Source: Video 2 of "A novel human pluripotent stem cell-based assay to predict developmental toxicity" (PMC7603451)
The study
The authors grow human induced pluripotent stem cells as 3D aggregates (embryoid bodies, EBs), one per well of a conical-bottom 96-well plate, apply a cardiomyocyte differentiation protocol, and test how chemicals affect the EBs.

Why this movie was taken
It is one of three example movies illustrating the visual scoring scale used on the last day of the assay. Each EB is watched for up to 10 s and scored 0 (no movement), 2 (the entire area of the sphere contracts) or 1 (anything in between). This is a single light-microscopy view of one EB in its well, without fluorescent markers. The cell line (BIONi010-C, IMR90-1 or IMR90-4) and any chemical treatment are not stated for this movie. No clock is printed and the frame interval is not given; many frames are duplicates. A red scale bar is at lower right, but its value is not legible.

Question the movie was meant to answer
Does the EB move during the recording, and if so, which parts of it and how often?

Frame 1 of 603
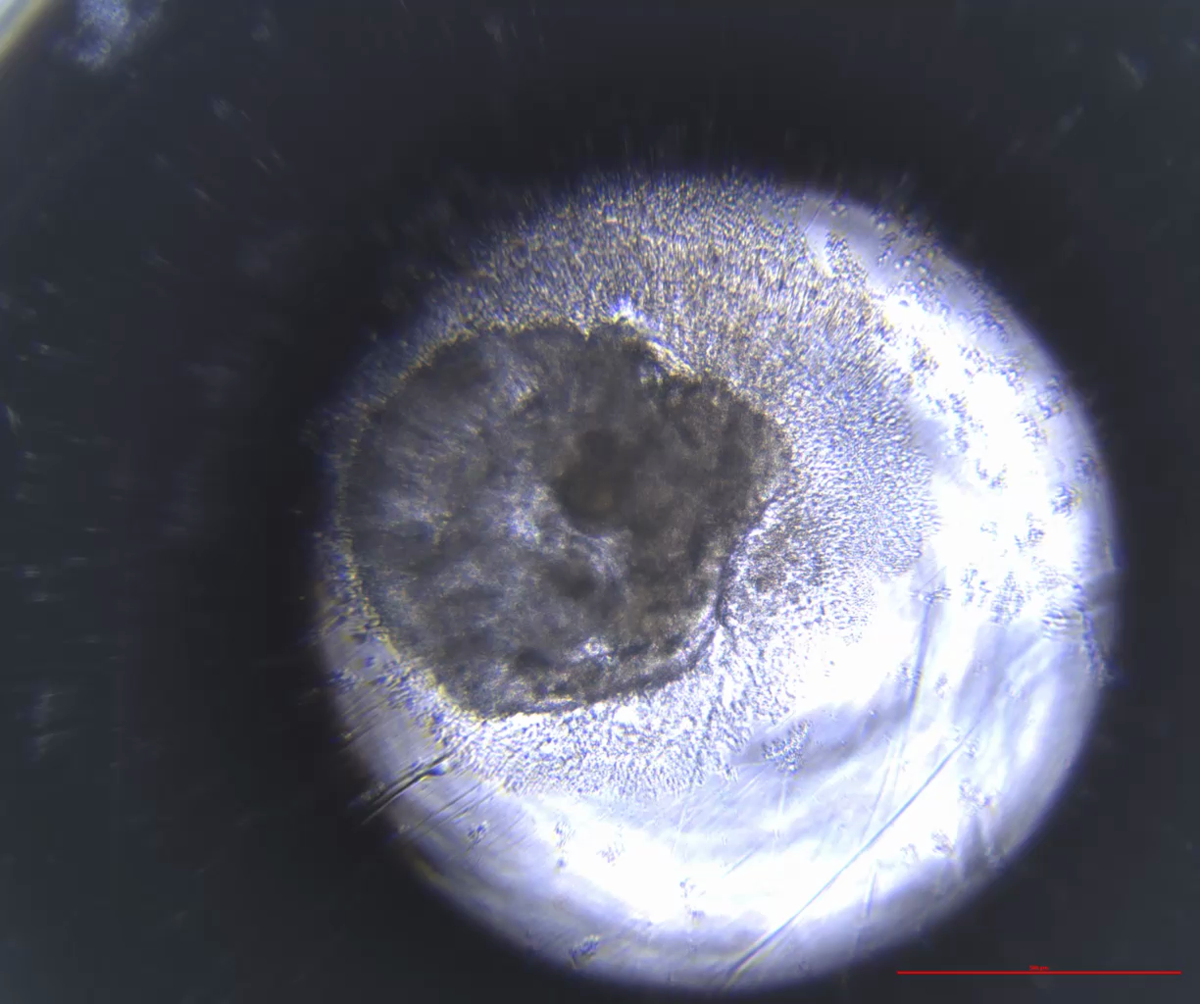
The embryoid body is a compact ball of cells derived from human induced pluripotent stem cells, pushed toward the heart lineage. In such protocols, timed Wnt and growth-factor signals drive cells through mesoderm to cardiomyocytes, usually alongside non-muscle cells. Cardiomyocytes that mature far enough fire spontaneous action potentials; calcium enters, triggers further release from the sarcoplasmic reticulum, and sarcomeres shorten. Gap junctions pass excitation between neighbours, so a well-connected muscle mass beats as one, while isolated patches move only locally and drag on passive tissue. The assay uses this movement as a readout: chemicals that disturb differentiation, survival or coupling should reduce it.

Here the aggregate is no longer a smooth sphere. Its lobed, uneven body transmits light poorly where tissue is thick, with one especially dense core that could be packed cells or dead material, and paler areas that may be thinner or fluid-filled. Around it a granular, closely packed layer with a partly radial grain spreads over the well wall, probably cells that attached and crawled out, which would anchor the body and resist any contraction. Morphology cannot identify cardiomyocytes without markers, and a single frame cannot show beating, so contractile state remains open; this is the reference position.

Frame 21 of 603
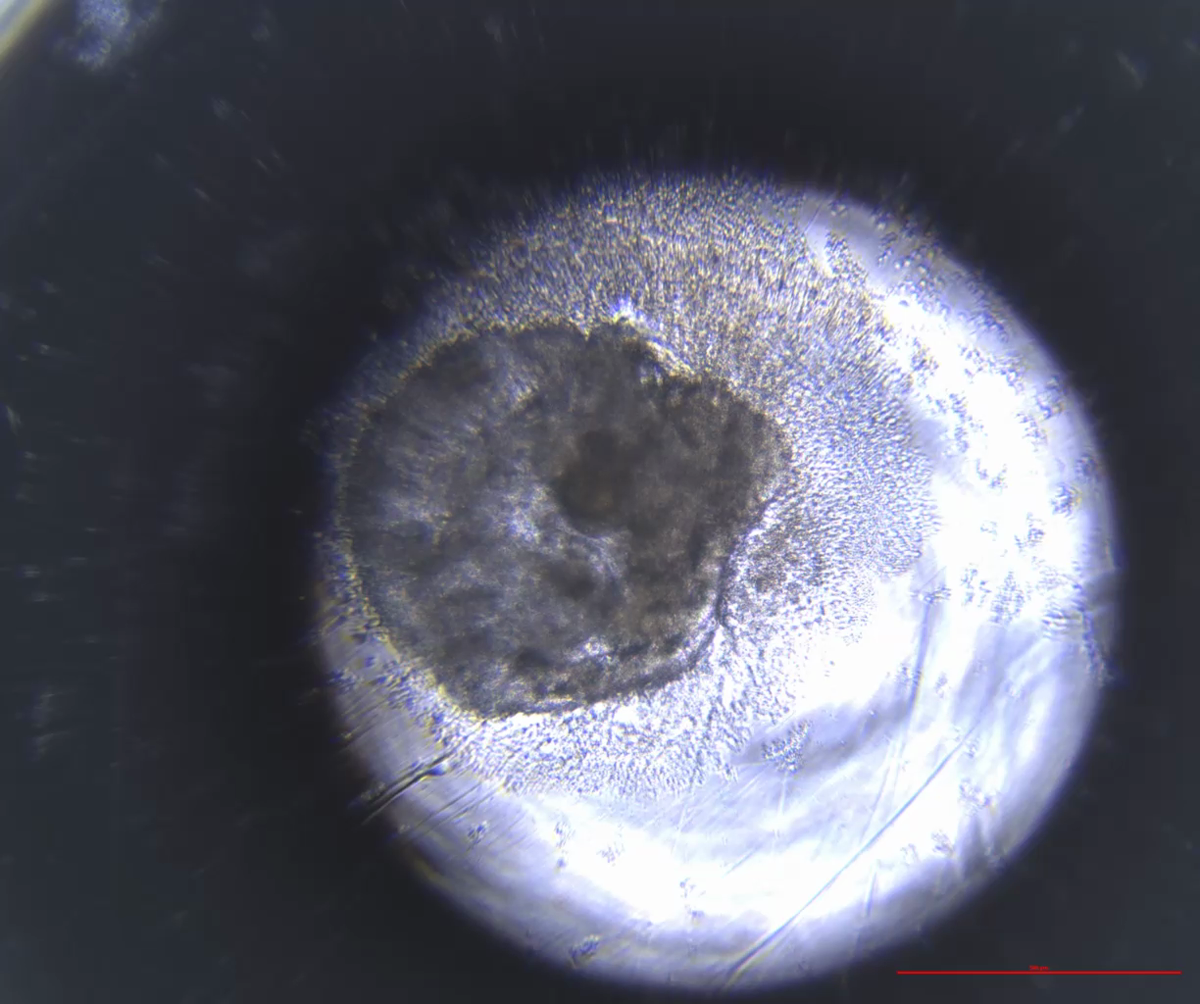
The embryoid body shows no contraction I can distinguish from frame-to-frame flicker. Its outer margin, dense core and paler regions hold their positions, and the attached cell layer beside it is not tugged. A shortening muscle patch would normally pull in neighbouring tissue and then let it spring back, and neither phase appears here.

This does not yet separate a non-beating aggregate from one resting between beats. Spontaneous iPSC-derived cardiomyocytes often beat roughly once every second or two, sometimes more slowly, and with an unknown frame interval and many duplicated frames this stretch may fall within a single diastolic pause. Weak or deep contractions could also be absorbed by passive tissue before they reach a visible edge. The stillness therefore supports only a quiet interval, not a score of 0 or a failure of cardiac differentiation.

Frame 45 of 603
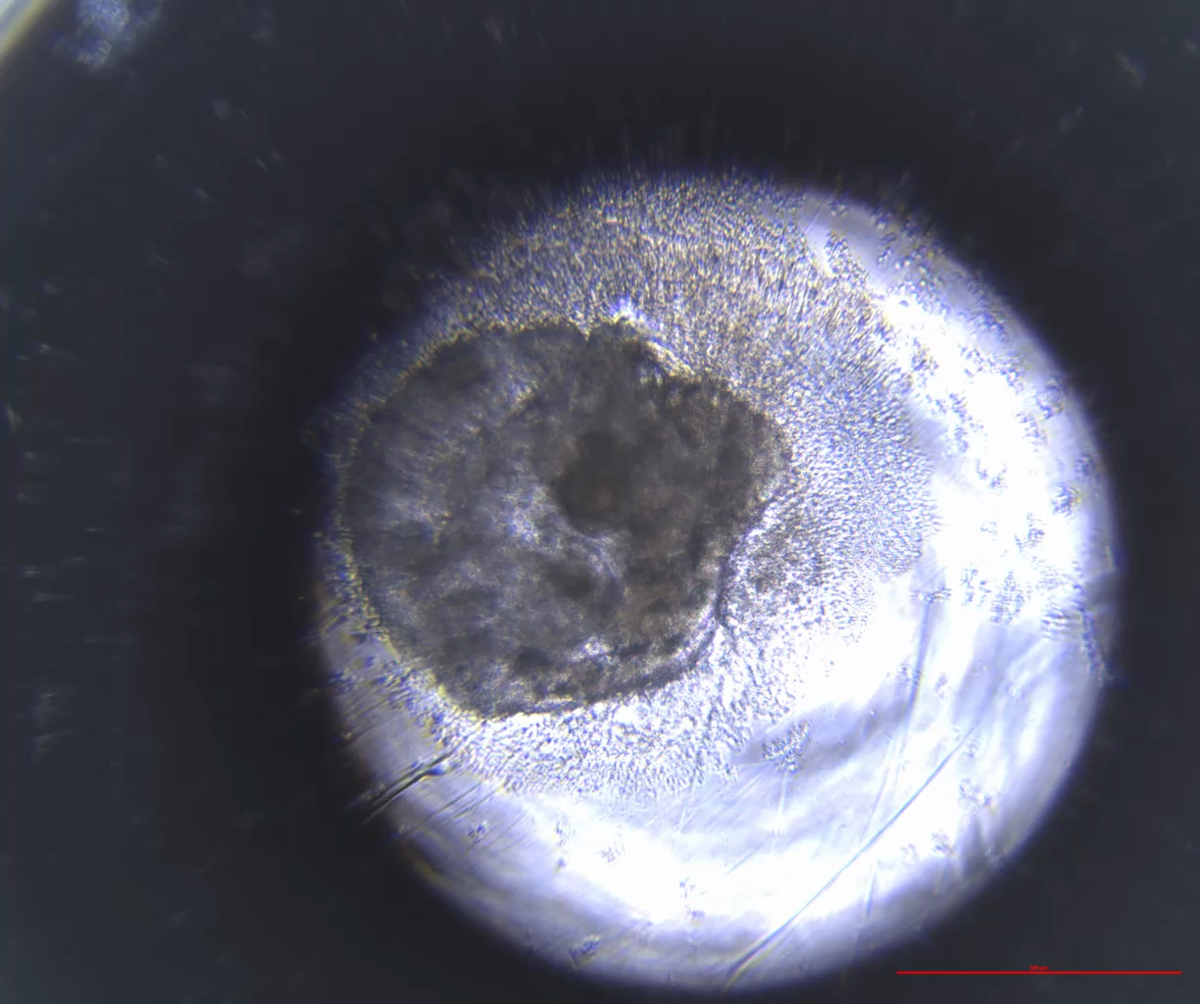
The embryoid body stays mechanically quiet: its notched upper margin, dense core and the cleft beside the attached cell layer keep their spacing throughout this stretch, and no part of it shortens and relaxes. The surrounding layer, which would be pulled if a muscle patch contracted at the edge, is equally still.

The quiet run is now longer, which weakens the idea of a fast-beating aggregate, although a slow pacemaker rhythm could still leave a pause this long, and a brief twitch could fall between the frames examined. If cardiomyocytes are present, they are either electrically silent here or too few, too immature or too deeply buried to move the visible tissue. These explanations cannot be separated without calcium or sarcomere markers, so the score remains undecided between 0 and a body that has yet to beat.

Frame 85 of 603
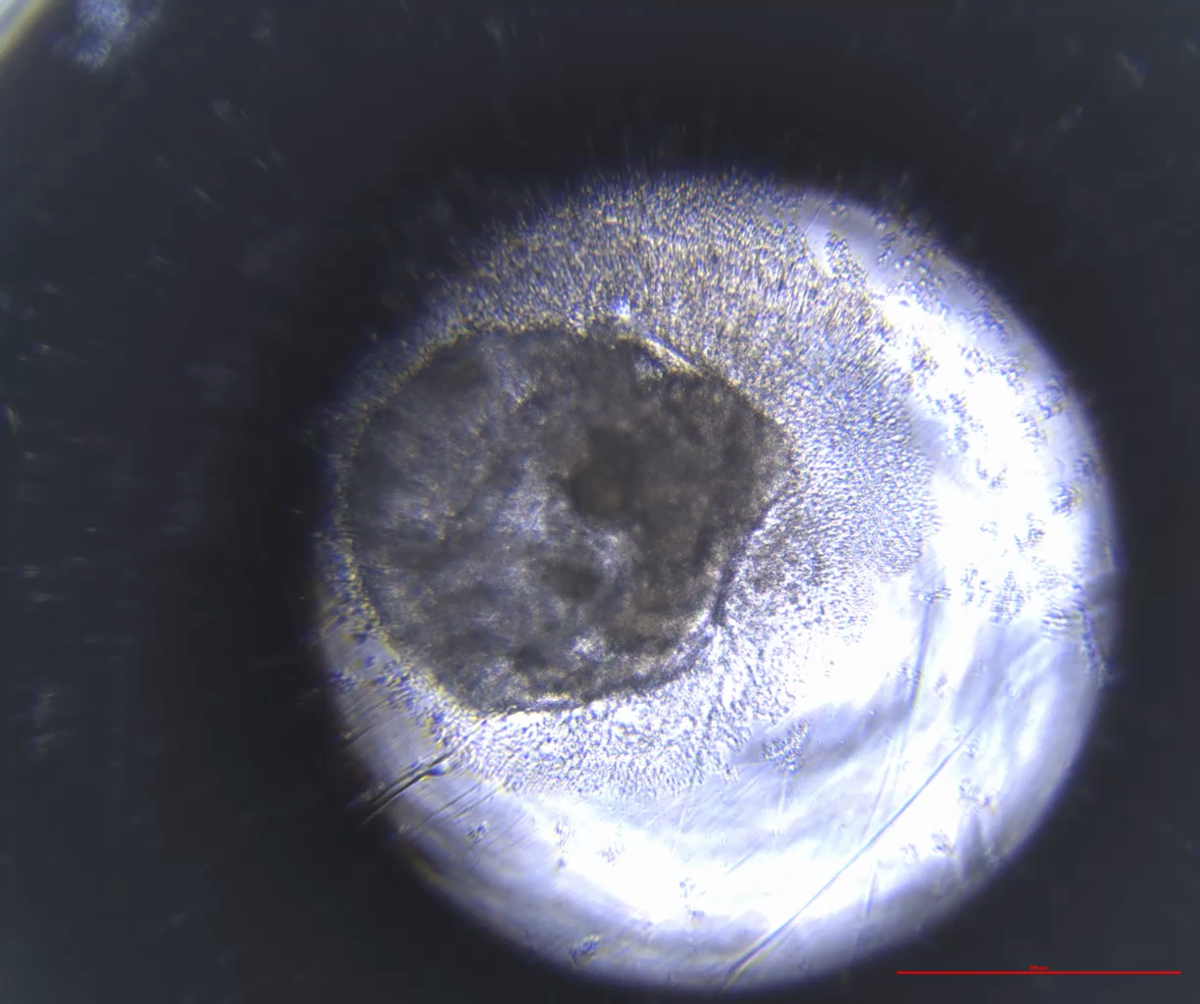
The embryoid body is now beating: it completes one whole contraction and begins a second, so the earlier stillness was a diastolic pause. The first beat starts near frame 49, peaks near 57 and has recoiled almost to the resting shape by 79. A new shortening begins by 81, about 32 frames after the first, and is near full extent at frame 85. In both, the dense core and pale central tissue travel toward the lobe by roughly 2 to 2.5% of the body's width, the lobe's shoulder and tip bulge outward, the lower rim draws in, and a pale gap opens at the notch beside the attached layer. Marks on the well stay put, which argues against stage drift, and the repeated return to one shape fits beating and not crawling.

Probably gap-junction-coupled cardiomyocytes fire and shorten together. In the first beat the lower rim and the half away from the lobe shift a frame or two before the core, and the lobe's tip moves last, so activation may not start in the lobe. The far margin moves about a fifth as far as the core or less. Score 0 is ruled out; almost the whole imaged body is displaced, so the choice between 1 and 2 turns on whether the far half contracts or is pulled.

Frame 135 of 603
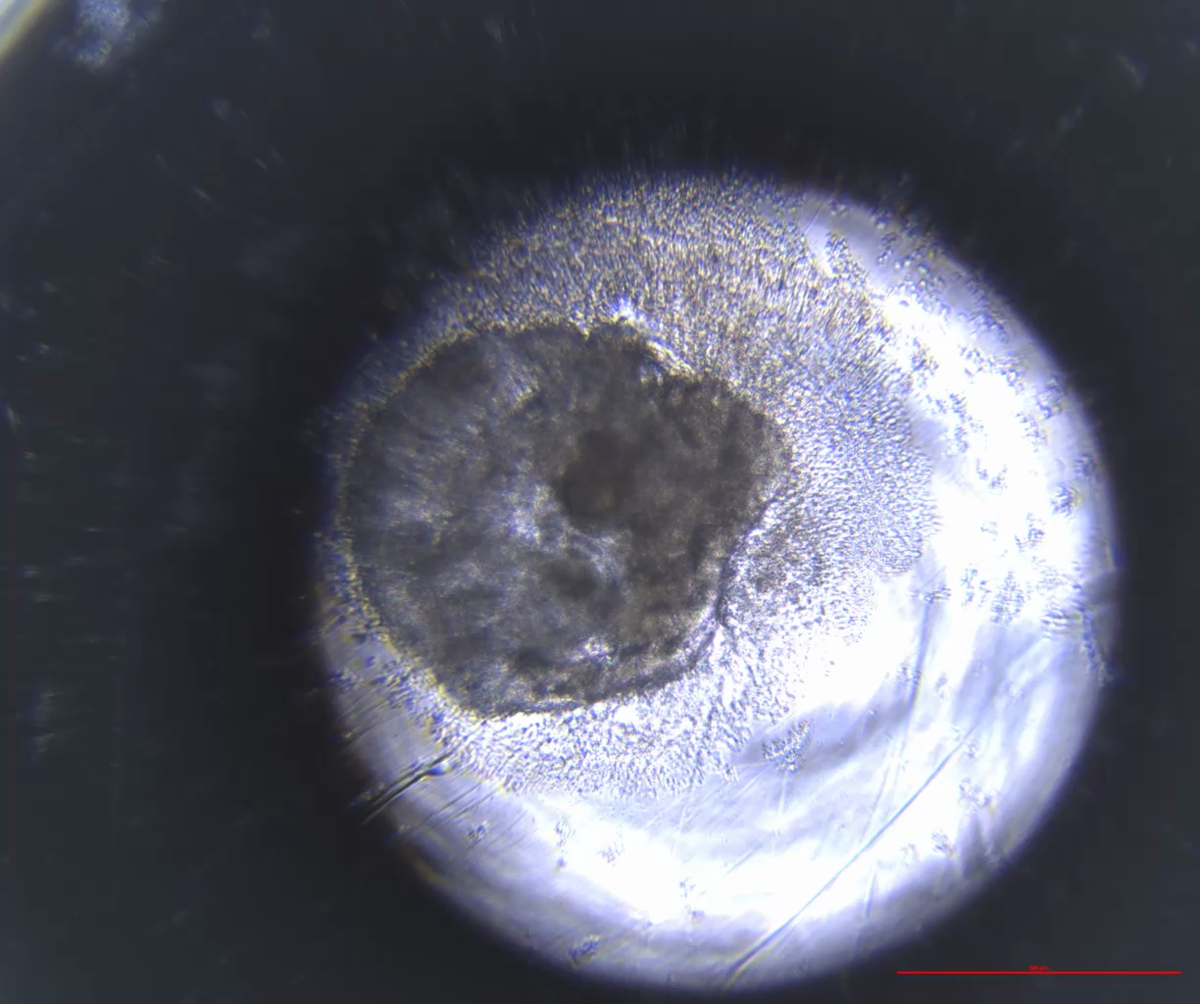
The embryoid body finishes its second beat and fires a third before it has fully relaxed. The second contraction peaks near frame 90; the core then slides back to about 15% of its excursion by frame 105, and within two frames it is moving out again. The third beat comes only about 25 frames after the second, peaks near 114, and by frame 135 has recoiled to within about an eighth of its excursion, with the shoulder rounded and the gap at the notch nearly closed.

The third beat reaches the same extent as the first two although it begins from partly shortened tissue. In cardiomyocytes generally, relaxation follows calcium uptake into the sarcoplasmic reticulum and its removal by sodium-calcium exchange. A full-sized early beat suggests that enough releasable calcium was already restored, but leftover shortening could also help it reach that position, and displacement is not force.

Three beats about 25 to 32 frames apart look like a short, fast run. A rapid pacemaker, re-entry or afterdepolarizations could each produce one, and movement alone cannot tell them apart. Nearly all of the body shifts again, least at the far margin.

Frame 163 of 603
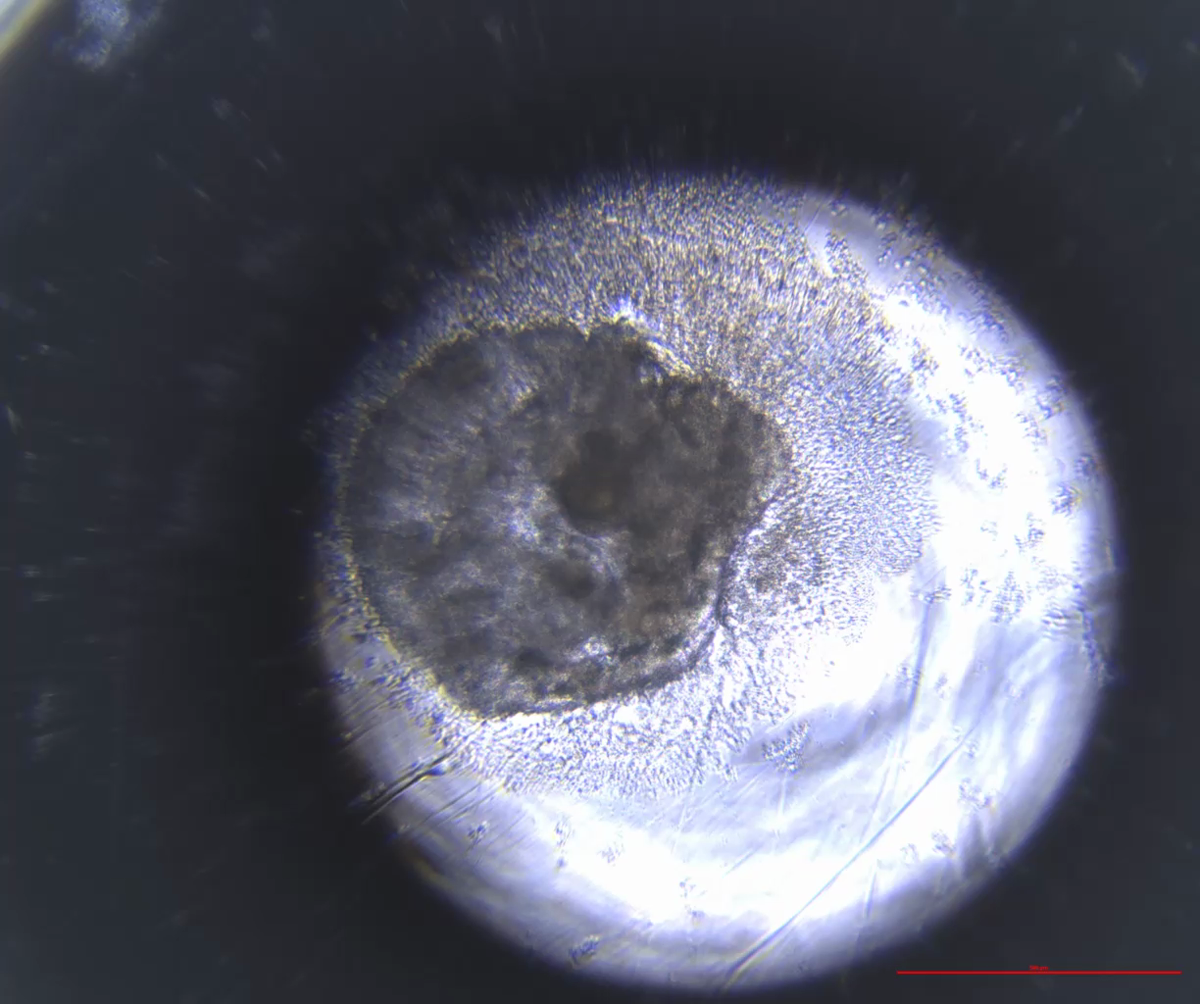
The embryoid body is now resting after its third beat: the dense-core lobe keeps its rounded shoulder, the cleft beside the attached layer stays narrow, and the core creeps back only slightly toward its original position. The recoil is essentially complete and no new contraction starts. Tissue that returns to a stable resting shape and holds it behaves like elastic tissue around muscle in diastole, which again fits beating better than crawling or tearing.

In spontaneously active iPSC-derived cardiomyocytes generally, such a pause is the time in which slow inward currents bring the membrane back to threshold. Whether that is happening here cannot be seen. About 56 frames have passed since the third onset, already longer than the roughly 32 and 25 frames that separated the first three beats, so the opening run has ended or slowed. If the 603 frames cover roughly the assay's 10 s, that is just under one second, an unremarkable gap, but that timing is a guess.

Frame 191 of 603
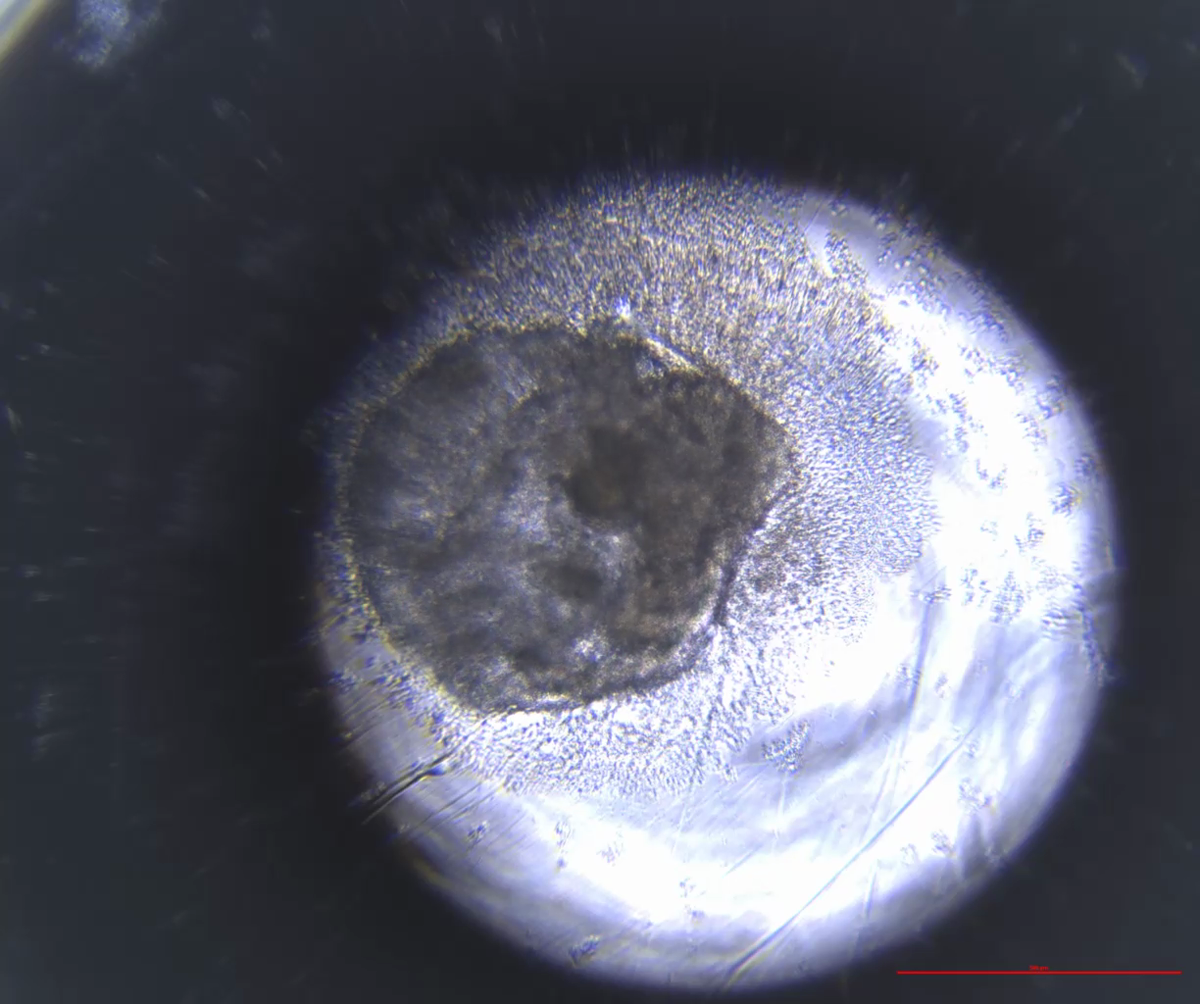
The embryoid body fires a fourth beat after a longer pause and repeats the earlier deformation. It rests until about frame 177, then within some ten frames the shoulder becomes straight and angular, the pale gap at the notch reopens, the core shifts toward the lobe and the lower rim draws in. The rise takes fewer frames than the recoil of the previous beat, as expected when calcium release activates sarcomeres quickly and its removal is slower. Returning to the same shape points to the same coupled cardiomyocytes firing again.

The lower rim and the half away from the lobe reach half of their movement about one and a half frames before the core, and the lobe's tip follows last. The lower rim has begun to recoil while core and lobe are still near full extent at frame 191. This could be excitation spreading from the rim toward the lobe, or softer tissue yielding first; movement cannot locate the pacemaker.

About 74 frames separate this onset from the third, against 32 and 25 before, so the rhythm has slowed. Strain reaches nearly all of the body, least at the far margin, so score 2 cannot be set aside for 1.

